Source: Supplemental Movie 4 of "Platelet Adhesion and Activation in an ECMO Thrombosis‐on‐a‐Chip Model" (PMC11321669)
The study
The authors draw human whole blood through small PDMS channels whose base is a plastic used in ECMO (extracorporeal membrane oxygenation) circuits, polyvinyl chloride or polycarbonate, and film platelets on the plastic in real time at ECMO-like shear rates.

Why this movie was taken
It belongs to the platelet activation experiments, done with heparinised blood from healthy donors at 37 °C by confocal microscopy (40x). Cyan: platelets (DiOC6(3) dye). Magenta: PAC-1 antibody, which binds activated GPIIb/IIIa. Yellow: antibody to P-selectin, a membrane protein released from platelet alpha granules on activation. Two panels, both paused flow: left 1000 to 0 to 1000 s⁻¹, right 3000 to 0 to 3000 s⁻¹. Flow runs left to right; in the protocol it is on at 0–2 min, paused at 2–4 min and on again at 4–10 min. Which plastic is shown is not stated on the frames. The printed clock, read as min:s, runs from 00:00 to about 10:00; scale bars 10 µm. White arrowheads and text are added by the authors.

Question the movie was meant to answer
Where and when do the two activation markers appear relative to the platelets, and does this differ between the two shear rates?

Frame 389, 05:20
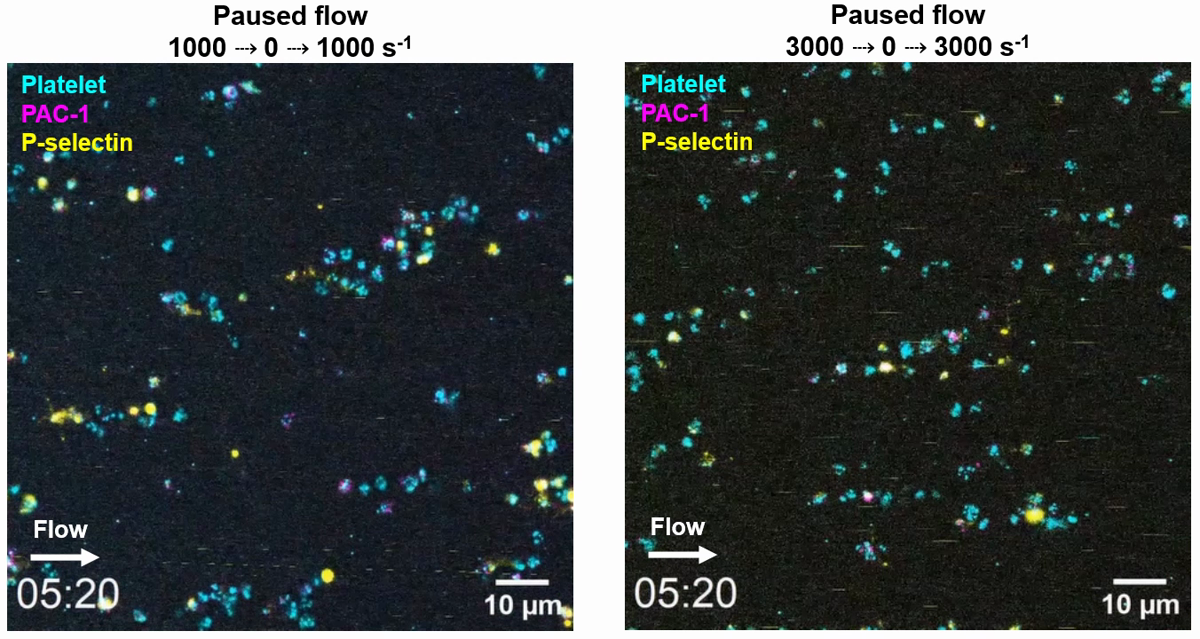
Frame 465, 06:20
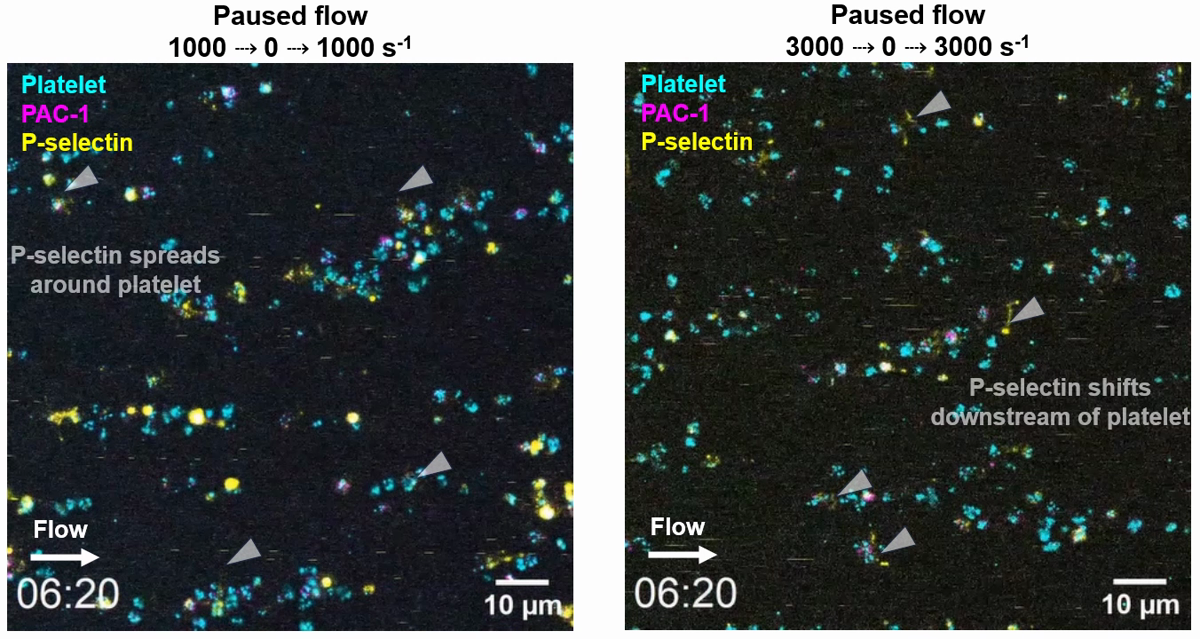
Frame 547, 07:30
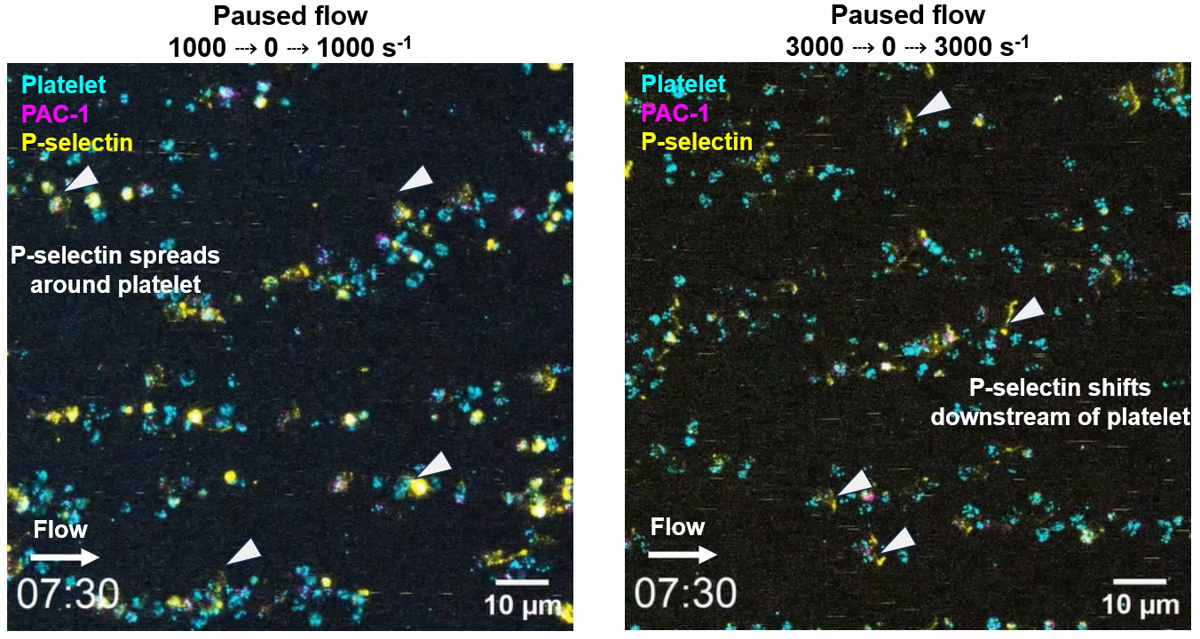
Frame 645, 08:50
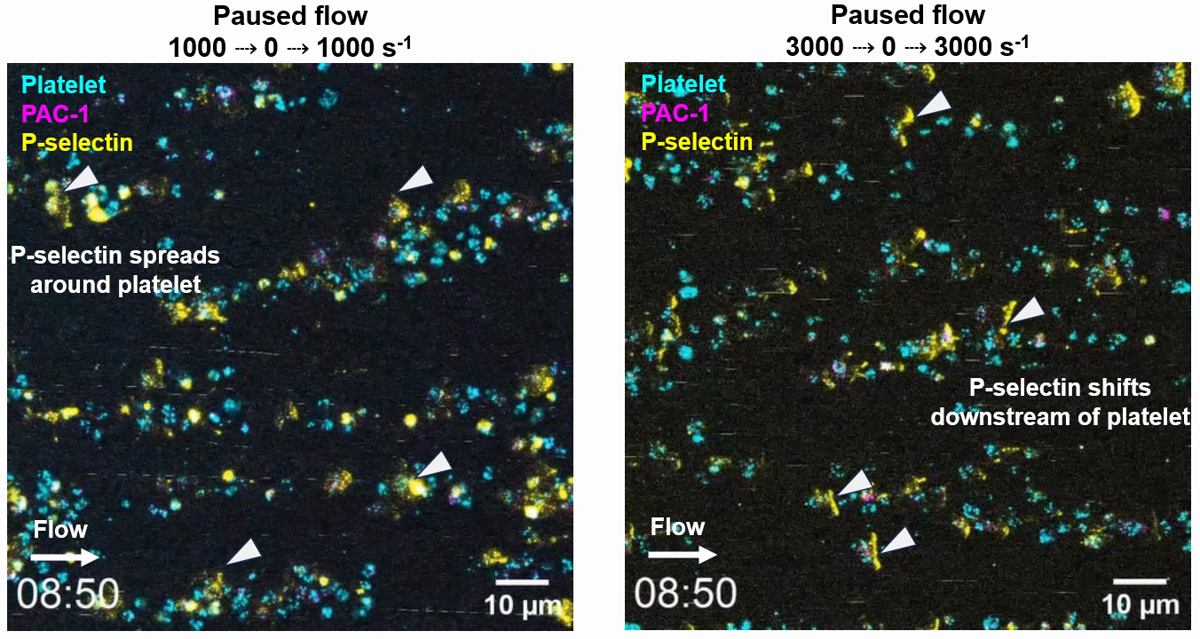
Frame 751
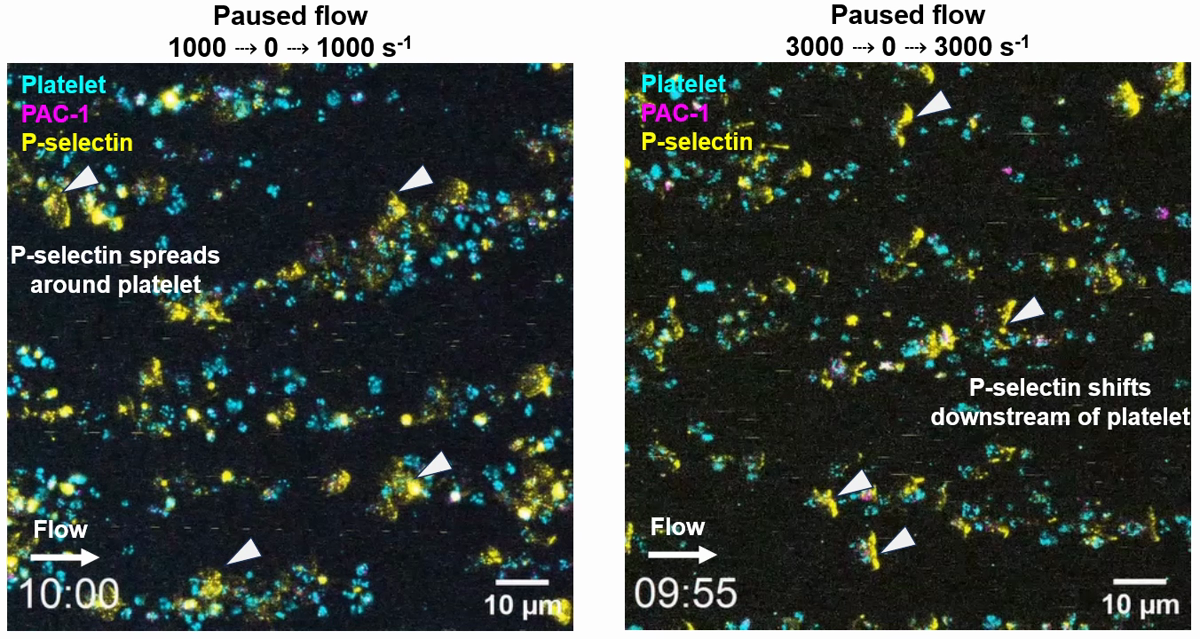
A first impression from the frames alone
PAC-1 may fade on some residents as P-selectin takes over. Seen: the upstream cluster shows PAC-1 at about 04:40–05:20 but is dominated by P-selectin by 07:30. The isolated resident below the chain looks mainly PAC-1-positive at 05:15 and mainly P-selectin-positive by 07:55–10:00. The founder spot changes from mixed signal to mostly P-selectin. Other residents keep PAC-1, so the loss is not uniform. Established: fibrinogen competes with PAC-1, and strongly activated procoagulant platelets can close GPIIb/IIIa. Inference: integrin opening may be transient or become masked after granule release, which would explain why PAC-1 area plateaus while P-selectin rises.

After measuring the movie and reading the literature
PAC-1 fades, but the platelet dye fades too
In the cores of all three stuck platelets named, the signal for switched-on integrin fades while P-selectin grows, but the general platelet dye fades there too and also on neighbours without the integrin signal, so the movie does not show that the integrin closes.

The first reader saw PAC-1, the antibody for open integrin, give way to P-selectin on three long-resident spots and suggested that the integrin closes or is masked after granule release. What the claim most needs, a bleaching control and an independent integrin reporter, cannot be had from this rendered movie.

The fading is seen in the cores of 3 of 3 named residents. The isolated one loses about four-fifths of its core PAC-1 between 360 and 590 s while P-selectin quadruples. Yellow is not merely hiding magenta: adding each cell's own late yellow to its earlier image did not lower the PAC-1 estimate in 5 of 5 cells, and raw blue falls in all three named cores. In wider circles, however, only the isolated cell shows a fall; the founder is flat and the cluster is contaminated by a caption. Hence partly confirmed.

Three comparisons speak against selective integrin closure. The general dye falls in the same 3 of 3 cores. In the left panel, PAC-1-negative neighbours lose dye at a similar rate, keeping 0.63-0.68 over two minutes (n=30, 44, 71) against 0.54-0.59 (n=28, 35, 32), not significantly different. And PAC-1 is kept better, not worse, where P-selectin rises, in 3 of 3 left windows; crosstalk may contribute to that sign.

I therefore favour loss of core fluorescence that is not specific to PAC-1, through bleaching or dye loss, optical drift and thinning. This is inferred. The left panel's PAC-1-channel background drops while the right one does not, and cores break into dots and spread.

Several results go against this reading. Among PAC-1-positive cells, dye is lost more where P-selectin rises in 3 of 3 left windows. New arrivals keep more dye than residents in 3 of 4 windows, and the 3000 s-1 panel fades less. Uniform bleaching explains none of these. They leave room for a procoagulant-like change, since such platelets lose PAC-1 binding and mitochondrial potential and DiOC6(3) can report that potential.

PAC-1 reversal with retained P-selectin is already published for suspended platelets; only the setting would be new. The source paper reports P-selectin spreading and core-restricted PAC-1, and plots a nearly flat PAC-1 area for this condition on PVC, but no single-cell trace. Its other three movies carry no PAC-1. The deciding experiment varies scan interval at fixed duration, with annexin V and a potential-independent platelet label.

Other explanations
1. Procoagulant-like conversion (integrin closure plus loss of a potential-sensitive dye). About 22%. For: PAC-1 and dye fall and P-selectin rises in 3 of 3 named cores; dye loss is greater on P-selectin-rising cells in 3 of 3 left windows; such a switch is reviewed in a check. Against: PAC-1-negative, P-selectin-flat neighbours also lose dye (keep 0.63-0.68); PAC-1 itself is lost no more on P-selectin-rising cells; no annexin V.
2. Selective integrin closure, or fibrinogen masking after degranulation (the first reader's view). About 8%. For: reversal with P-selectin retained is published for suspended platelets. Against: dye falls in 3 of 3 cores; PAC-1 loss is not greater on P-selectin-rising cells in 3 of 3 left windows; (386,508) loses PAC-1 before P-selectin rises.
3. Redistribution or fragmentation, leaving P-selectin-rich membrane. About 10%. For: cores break into dots and spread; founder PAC-1 is flat in the wide ROI. Against: the isolated cell still falls to 0.40 in the wide ROI.
4. Display illusion (saturation or yellow over magenta). About 2%; rejected in 5 of 5 cells by the digital control, which assumes pure yellow.

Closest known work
PMC11193594 (opened), nearest: CRP- or TRAP6-stimulated washed platelets lose PAC-1 from 10 to 20 min (92->60%, 93->53%) while P-selectin stays high. Same pattern; differs in being suspension cytometry labelled after stimulation, with no surface or flow. Left as new here: only live single-cell fading on ECMO plastic, cause untested.
PMC8910683 (opened): COAT-platelet review; PAC-1 binding is downregulated after 1-2 min by calpain closure or alpha-granule protein masking. Same mechanism as proposed; no polymer imaging in the passages read.
PMC5780418 (opened): normal-sized platelets keep active integrin and mitochondrial potential, smaller ones and fragments expose phosphatidylserine; cytometry.
PMC12561393 (abstract only, not opened): ECMO membrane-lung materials, CD62P/PAC-1 after static assay.

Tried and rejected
- Saturation/overlay masking: rejected, 5 of 5 cells.
- Yellow crosstalk: about 7% into unmixed PAC-1 on one pure spot (206,453). It raises late PAC-1, so it cannot make the loss, but it may produce part of the positive correlation between PAC-1 retention and P-selectin rise (Spearman 0.35 left, 0.53 right).
- P-selectin-linked PAC-1 loss: sign opposite in 3 of 3 left windows; right panel has only 3-5 rising cells per window.
- Uniform bleaching alone: does not fit the panel difference or the new-arrival dye data. New-arrival PAC-1 ratios scatter (0.30-1.31 left, n=5-8) and decide nothing.
- Drift: under 2 px on the right; phase correlation failed on the left because of captions and new cells, so left stability was judged by eye.
- 'PAC-1 area plateaus': rendered left area rises 2845 -> 5939 px at the lower threshold and slows at the higher (1374 -> 2507, 300-600 s), although crosstalk can inflate it; the published PVC curve is nearly flat.
- Captions picked as cells; masked in a check, some clock objects remain.

